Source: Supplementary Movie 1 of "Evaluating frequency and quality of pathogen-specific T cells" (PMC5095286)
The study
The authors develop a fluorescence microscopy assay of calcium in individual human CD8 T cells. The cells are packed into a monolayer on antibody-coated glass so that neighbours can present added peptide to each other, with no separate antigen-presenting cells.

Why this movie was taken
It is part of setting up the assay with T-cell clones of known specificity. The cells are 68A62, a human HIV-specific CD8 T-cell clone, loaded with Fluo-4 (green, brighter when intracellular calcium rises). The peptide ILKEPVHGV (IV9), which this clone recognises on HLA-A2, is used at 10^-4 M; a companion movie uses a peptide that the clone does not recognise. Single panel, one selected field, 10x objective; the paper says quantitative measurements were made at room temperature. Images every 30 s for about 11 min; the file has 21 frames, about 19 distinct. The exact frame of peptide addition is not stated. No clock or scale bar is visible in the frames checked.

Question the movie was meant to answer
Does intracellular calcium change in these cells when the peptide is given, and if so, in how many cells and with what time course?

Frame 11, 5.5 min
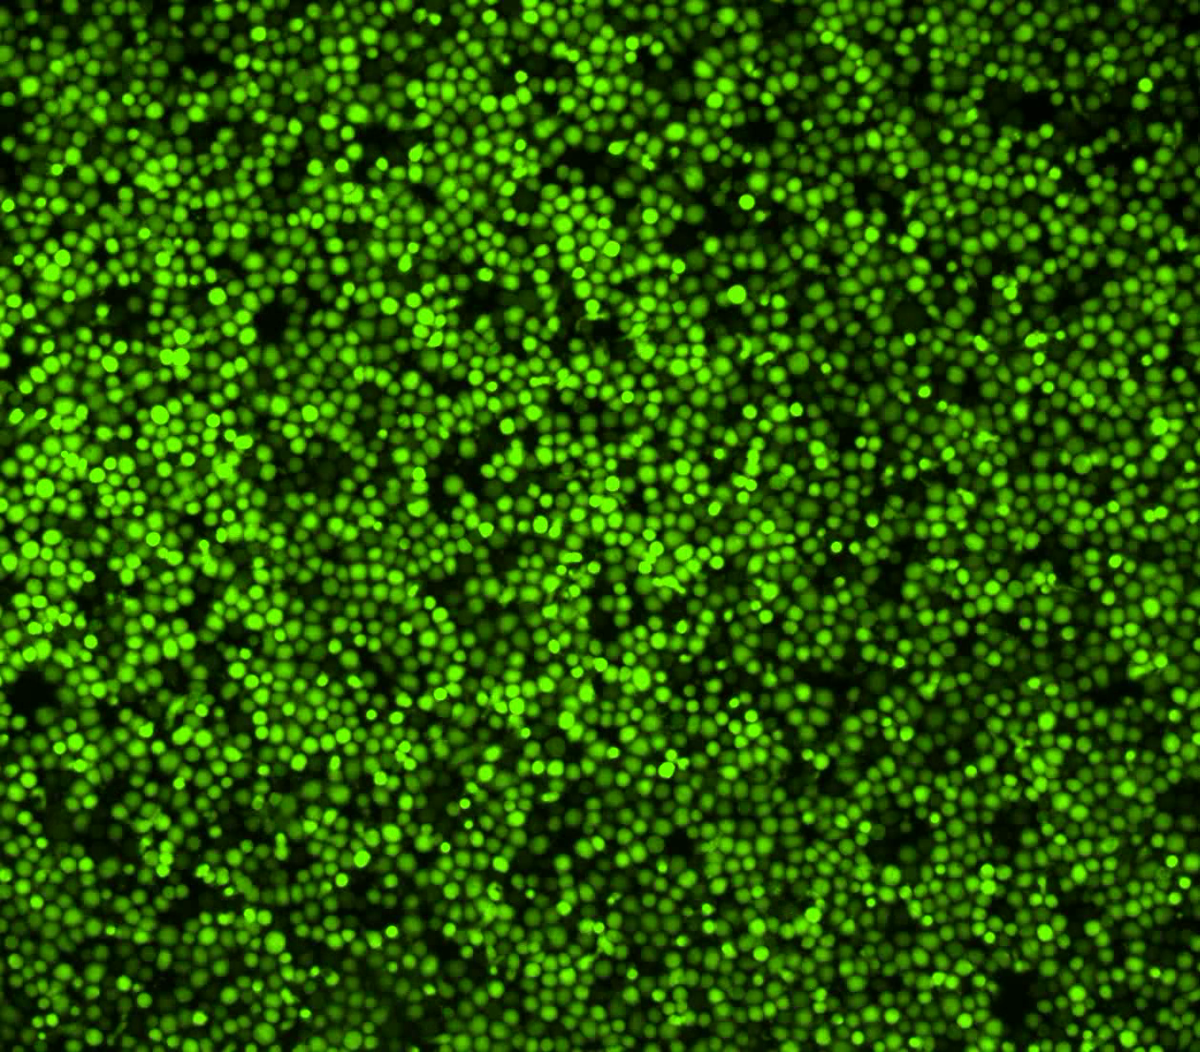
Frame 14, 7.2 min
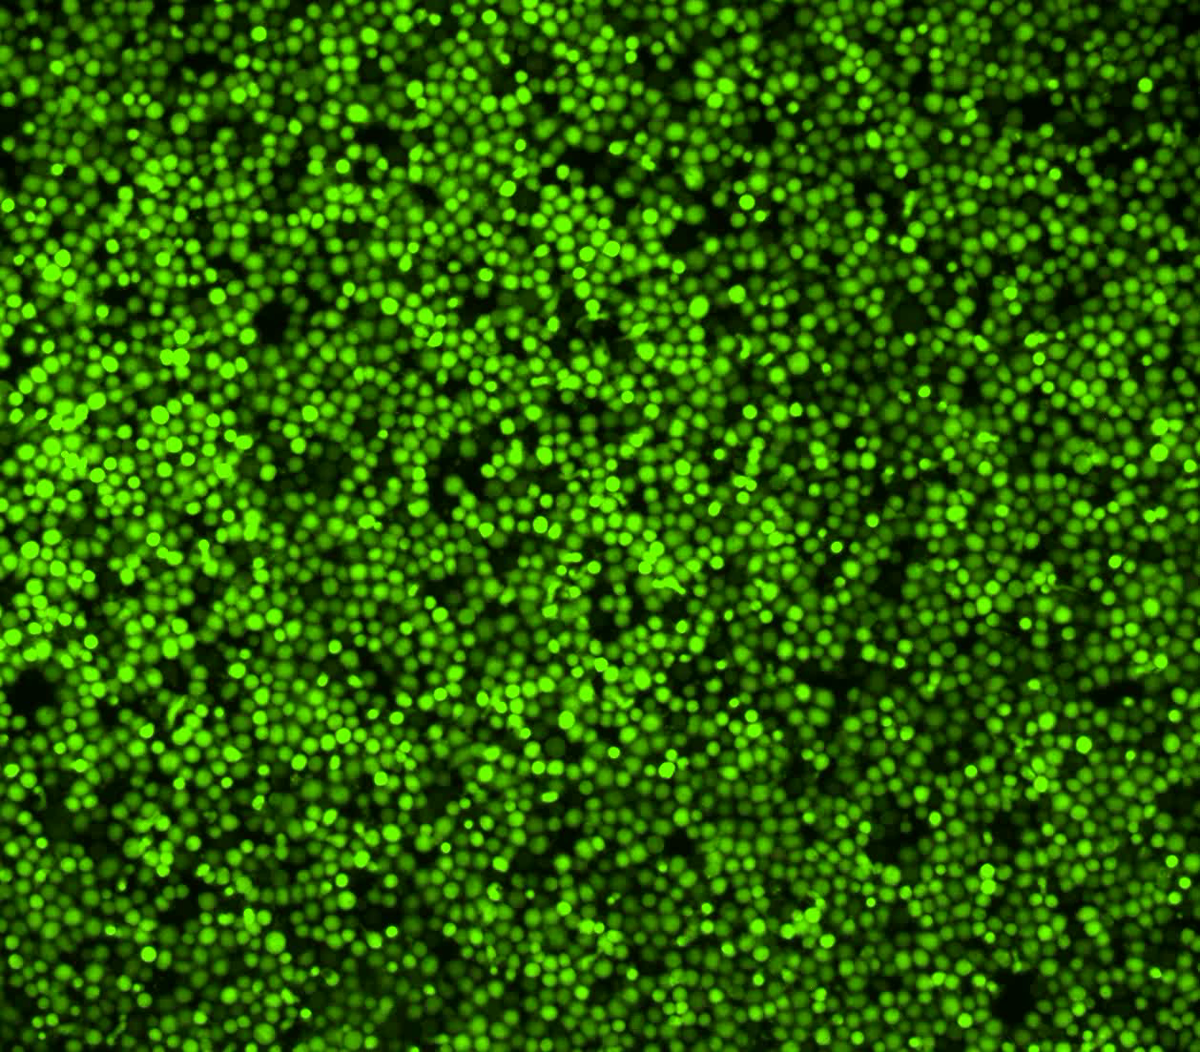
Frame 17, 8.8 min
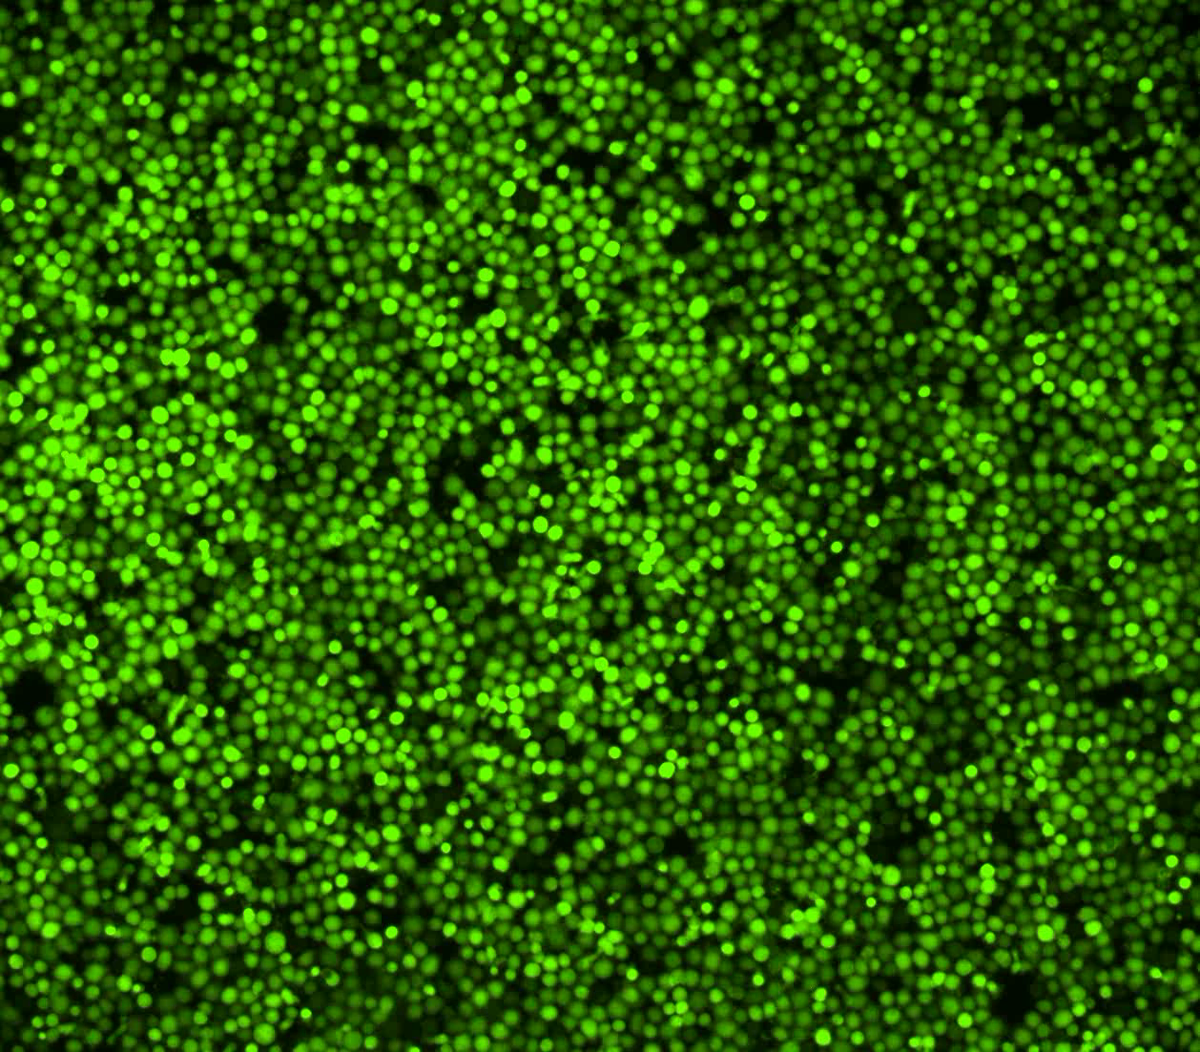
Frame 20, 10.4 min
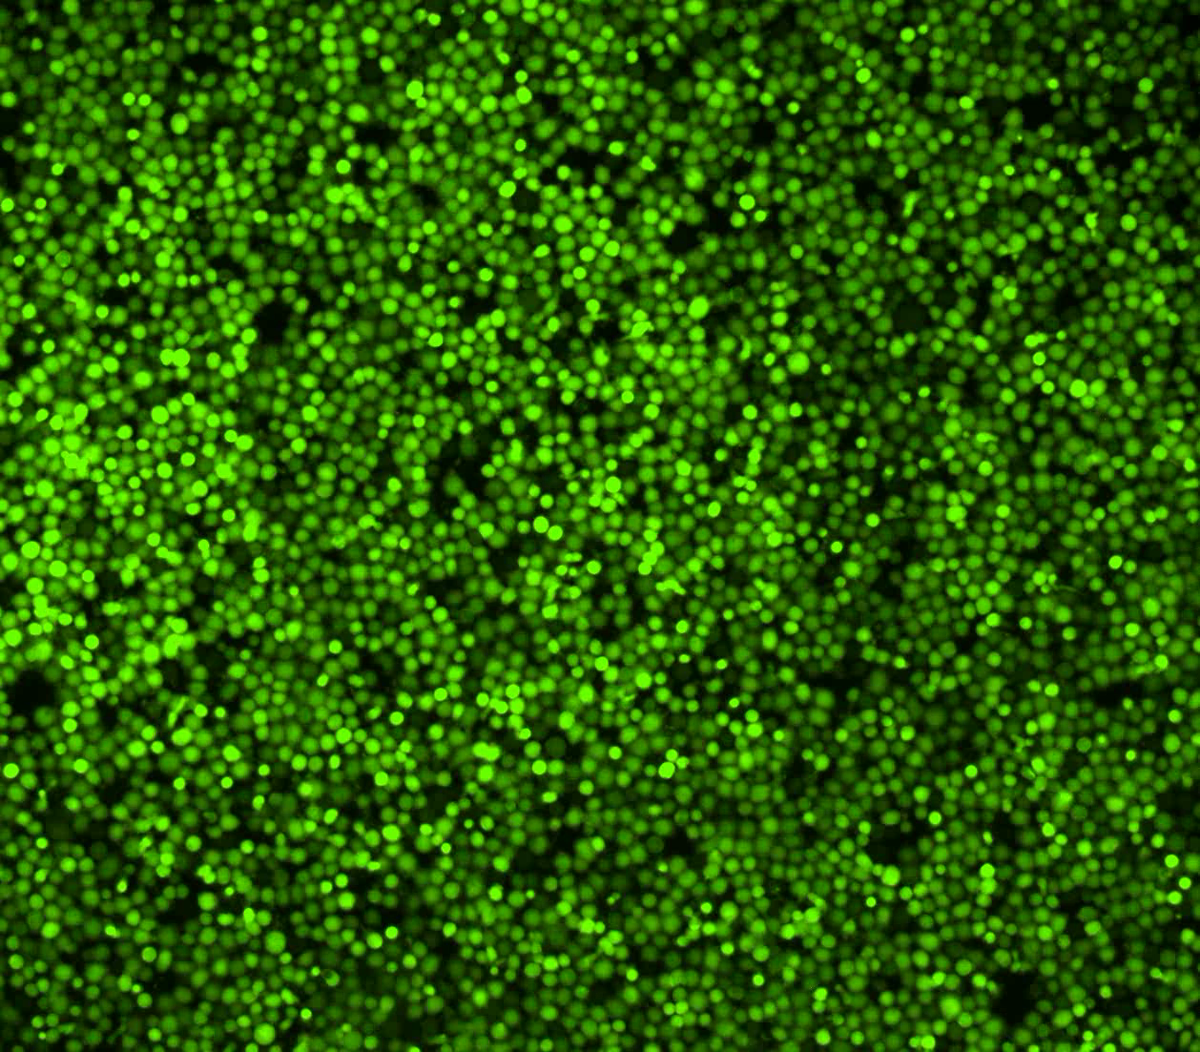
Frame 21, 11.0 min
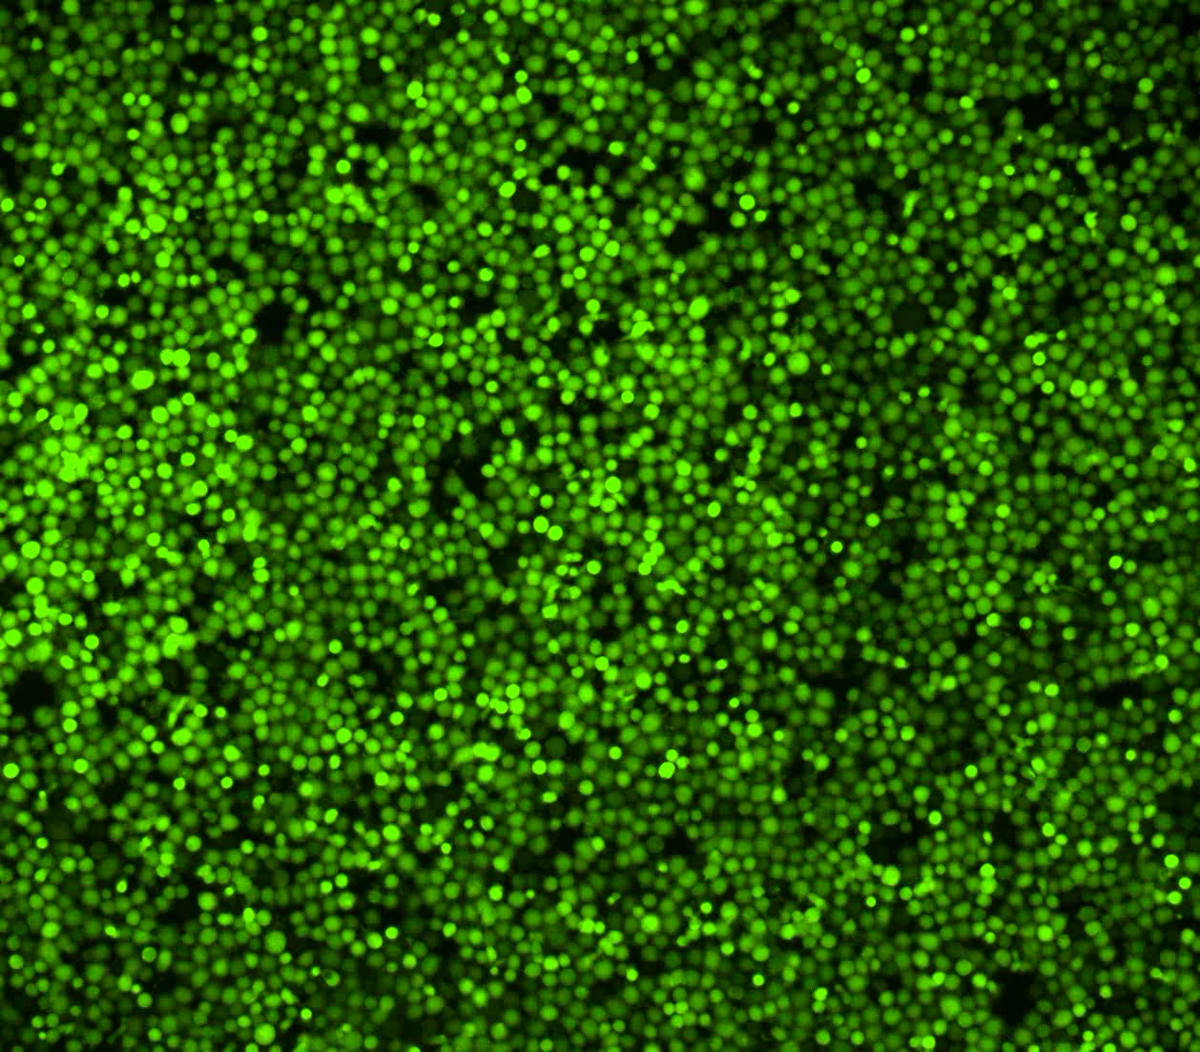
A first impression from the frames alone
Late, abrupt calcium jumps in cells that had mostly already responded: possible fratricide rather than renewed receptor signalling. Seen: minutes after the main wave a few cells per interval rise sharply while touching neighbours barely change. The 11.0 min example looks larger and more saturated than at 10.4 min. Known: activated CD8 T cells can release perforin within minutes, perforin pores let calcium into the target, and T cells that present peptide to each other can kill each other. Inference: every cell here is both killer and possible target, so some late jumps could be calcium entering through pores in a cell under attack. This would make the late signal partly a readout of being killed. Renewed Orai1 entry after fresh contact, or oscillation, is equally open, and saturation can exaggerate apparent size.

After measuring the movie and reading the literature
Late second calcium jumps in touching killer cells
In one movie, minutes after nearly all the killer T cells had responded, about three to five in a thousand per half minute showed a second abrupt rise in calcium signal while their surroundings stayed flat; whether this is renewed signalling or an attack by a neighbour was not tested.

Whether killer cells attack each other here cannot be decided: the movie has no death dye, degranulation marker, perforin block or channel block, and its 30 s sampling does not resolve the rise. What follows separates what is seen from what is inferred.

Seen. These human killer T cells are packed so that each can show peptide to its neighbours. Late in the movie single cells brighten abruptly while surroundings stay flat. After removing movement and double detections, 79 such events at frames 17 to 21 come from cells that had already responded, about 0.5% of cells per interval; a stricter count gives 41 of 15,130 cell-intervals. Pre-wave frames 2 to 4 give 0, 0 and 3 rises of this size, and the same clone with an unrecognised peptide gives 11 in 19 intervals. Usable donor movies contain 28 second jumps in 5,269 cell-intervals, not checked by eye.

The reader's enlargement is not general: median width is unchanged. A few cells do widen, including the likely example near (138,382), but all while approaching the top of the display range. A cruder area measure made jumpers look larger than first-wave cells, though it merges neighbours.

Of 51 jumpers that can be followed, 13 return to or below their earlier level and none falls to rest, but follow-up is at most four intervals. The rate is flat from frame 14. More jumps leave a plateau (48 of 85) than follow a dip (26), and 68 exceed the first peak by over 20 levels.

Inferred. Renewed or stepwise receptor signalling is the likeliest cause, at about 65%. Maintained, oscillating and single-peak responses are known side by side in other T cells. The plateau starts and higher second peaks fit simple oscillation poorly.

Attack remains open, at about 12%. Sublethal perforin hits on tumour cells give brief calcium events that 90% survive, so survival is no refutation, and killer cells presenting peptide can kill one another. Second jumps decay faster than first-wave steps, and all 7 closest pairs jump within one frame of each other, 3.3 expected. That is a small result found over several radii, and a new contact would do the same. A few cells gain protrusions, turn granular or fade, and 3 cells that had responded end below their own rest.

The paper plots averages, including this clone and peptide in Figure 3b, and mentions bursts and transient rises only as false positives. The case is a modest addition to known T-cell calcium behaviour.

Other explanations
(1) Perforin-pore entry during attack, as the cause of a substantial share: about 12%. For: perforin-dependent calcium events in tumour targets last a median 30 s with 90% survival, so recovery and lack of dye loss do not exclude it; killer cells presenting peptide can kill each other; 56 second jumps fell a median 14% in 3 frames while 79 first-wave steps rose 10%; of 7 pairs within 26 px, 7 jumped within one frame of each other (3.3 expected, p=0.004), also 16 of 21 within 45 px (9.9, p=0.008) and 27 of 42 within 70 px (19.9, p=0.027), several radii tried, no correction. Against: no general swelling, flat rate, no fall to rest in a short follow-up; the authors set killing apart from calcium as something not measurable at room temperature, though this movie's own temperature is not stated. Same-frame pairing alone is not significant (3 of 7, 1.4 expected, p=0.155), and a new contact between two cells would give the same pairing.
(2) Damage, burst or movement of single cells: about 10% as the main cause, likely for a minority. (1090,218) gains protrusions, (334,539) turns granular, (1065,184) flashes to 206 and fades to 60. At frame 21, 6 traced positions are below their own rest, 3 of which had risen by over 40; these could be lost or moved cells.
(3) Saturation: can explain enlargement, not the jumps, since 41 of 85 stay under 220.
(4) Late first responses: 12 of 122 late events had no earlier response above 15 levels; excluded from the 79.
(5) Focus, drift or codec artefact: about 3%. Unresolved other causes: about 10%.

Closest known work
Nearest, opened in passages: PMC3784497, single-cell calcium traces in stimulated T cells sorted into maintained, oscillating or unique; same kind of mixed response, but mouse naive CD4 cells and hybridomas. Left as new: only the measured rate and form of late second jumps in one human killer clone presenting peptide to itself, and an unconfirmed pairing in time. Opened in passages: PMC8410835, brief perforin-dependent calcium events in tumour targets, mostly survived, with a perforin-deficient control that is missing here. Opened in passages: PMC6881447, killer-cell membranes resist perforin, yet killing among killer cells occurs when they present cognate peptide. Abstract opening only: PMC10869718 (activated killer cells evade perforin by softness), PMC5302936 (fratricide among receptor-transgenic CD8 cells).

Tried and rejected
General swelling: not found by ray width; an area measure that differed (164 against 104 px) merges touching cells. Lysis: 20 to 38 abrupt falls over 30 per interval at frames 17 to 21, none reaching rest in that interval. Same-frame neighbours: excess against random cells (20 against 4.45, p below 0.001) vanished when frame labels were permuted at fixed positions (4 against 5.29, p=0.80 at 22 px), so it reflected where jumpers sit; the one-frame pairing survived removal of double detections. Donor and patient movies: late responders within 18 px of early ones more often than chance, 0.163 against 0.050 (43 late cells, p=0.0066), 0.217 against 0.113 (106, p=0.0014), 0.110 against 0.057 (73, p=0.051); at 24 px only the second stays below 0.05. This could suit contact effects, killing included, but halo, movement and clustered responders were not excluded. Early second jumps were commoner (2.12% at frame 10, 0.44% at frame 13), probably two-step first rises, not checked.

